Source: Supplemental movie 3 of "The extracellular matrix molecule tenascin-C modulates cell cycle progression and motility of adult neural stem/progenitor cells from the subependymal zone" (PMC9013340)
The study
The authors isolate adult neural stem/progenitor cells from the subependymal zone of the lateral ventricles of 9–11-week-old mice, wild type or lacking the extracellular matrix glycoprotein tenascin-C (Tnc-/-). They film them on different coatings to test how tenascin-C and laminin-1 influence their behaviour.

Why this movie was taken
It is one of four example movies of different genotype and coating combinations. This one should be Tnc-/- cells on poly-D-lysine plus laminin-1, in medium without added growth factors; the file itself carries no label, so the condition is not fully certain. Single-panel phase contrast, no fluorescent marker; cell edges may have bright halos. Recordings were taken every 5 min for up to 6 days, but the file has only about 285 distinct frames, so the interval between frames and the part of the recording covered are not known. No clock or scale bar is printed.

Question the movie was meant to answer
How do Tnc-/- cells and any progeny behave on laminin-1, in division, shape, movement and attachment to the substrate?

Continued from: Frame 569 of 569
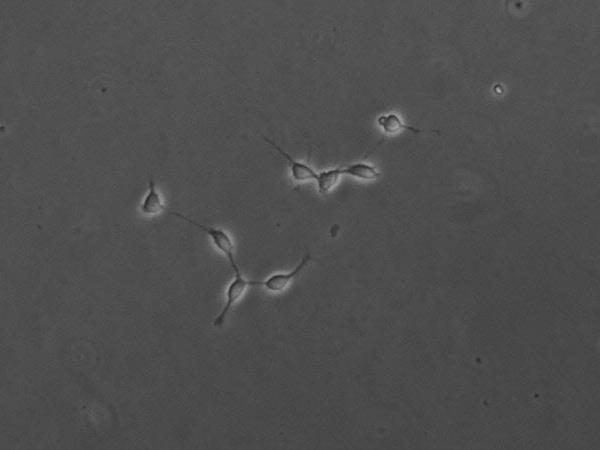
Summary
One subependymal zone cell, very probably Tnc-/- on laminin-1, produced eight cells through three rounds of division without added growth factors. Real times are unknown, so I use frame numbers. The founder probed with short-lived protrusions (1–73), held lasting arms (145), rounded (217) and cleaved at 218. Its daughters cleaved nearly together at 348 and 351, and all four granddaughters followed at 479, 484, 488 and 500. Each cell withdrew its arms to divide, and daughters respread within a few frames, often along their mother's former processes. Retraction fibres or retained adhesion sites could explain this.

Between divisions, cells moved by sliding the body into a process or advancing a broad front while the rear stayed attached. Actin protrusion, substrate grip and actomyosin contraction probably drive this cycle. The granddaughters dispersed (356–438), then partly slid back and redirected around their tethers (469). The eight cells repeatedly made, tensed and lost contacts (509–569), ending as a four-cell chain, a three-cell group and one separate cell.

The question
The movie answers much of it for this clone: it divides three times, with no cell visibly dying. Cells are mostly spindle-shaped, triangular or multipolar with long, thin processes. They migrate in short, reversible excursions, stay near their relatives and remain attached to the substrate, even through mitotic rounding.

The companion movies help with cause. Their labels are matched by file order, and the comparison is mostly one clone each. A Tnc-/- clone on poly-D-lysine alone also reaches eight attached, dispersed cells, so laminin-1 is not needed for three divisions or for spreading out. It has only about a quarter of the visible thin-process length per cell at the four- and eight-cell stages (5 against 22 pixels, then 2 against 9), and its cells end with few links. Long processes and the tethered network are therefore the traits that best fit laminin-1. On tenascin-C, most Tnc-/- cells stay clumped; a wild-type clone on poly-D-lysine becomes a compact sphere. No wild-type clone on laminin-1 is shown, so the part played by missing tenascin-C in process growth can't be separated here. Progeny fate cannot be read without markers.

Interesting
1. Daughters regrow their mothers' processes: shortly after division about 65–100% of the old arm length is reoccupied, against roughly 1–37% expected by chance (225, 353, 492, 503). Other cells respread along retraction fibres that store the interphase outline (PMC7614879). Daughters on poly-D-lysine alone also reoccupy their mothers' arms, so this probably doesn't need laminin-1. I am confident of the pattern, much less of the mechanism. Image retraction fibres and integrins, and cut fibres by laser before division.

2. Contacts form across families as readily as between sisters, and cell bodies move along them (519, 536, 567). Tension through reversible adhesions could organise the clone regardless of kinship; one body swung toward a new contact and sprang back within a frame (539). I am fairly sure of the contacts, less of the tension. Block N-cadherin or NCAM, inhibit myosin II, or cut links and measure recoil.

3. The founder divided late, its daughters 3 frames apart and the granddaughters over 21 frames, after cycles of about 130–150 frames. This suggests inherited cycle timing that drifts in an amplifying progenitor. Confidence is moderate, from one clone. Track many clones with a FUCCI reporter and a known frame interval, then stain for ASCL1, GFAP and doublecortin, and block EGF receptor to test self-made signals.

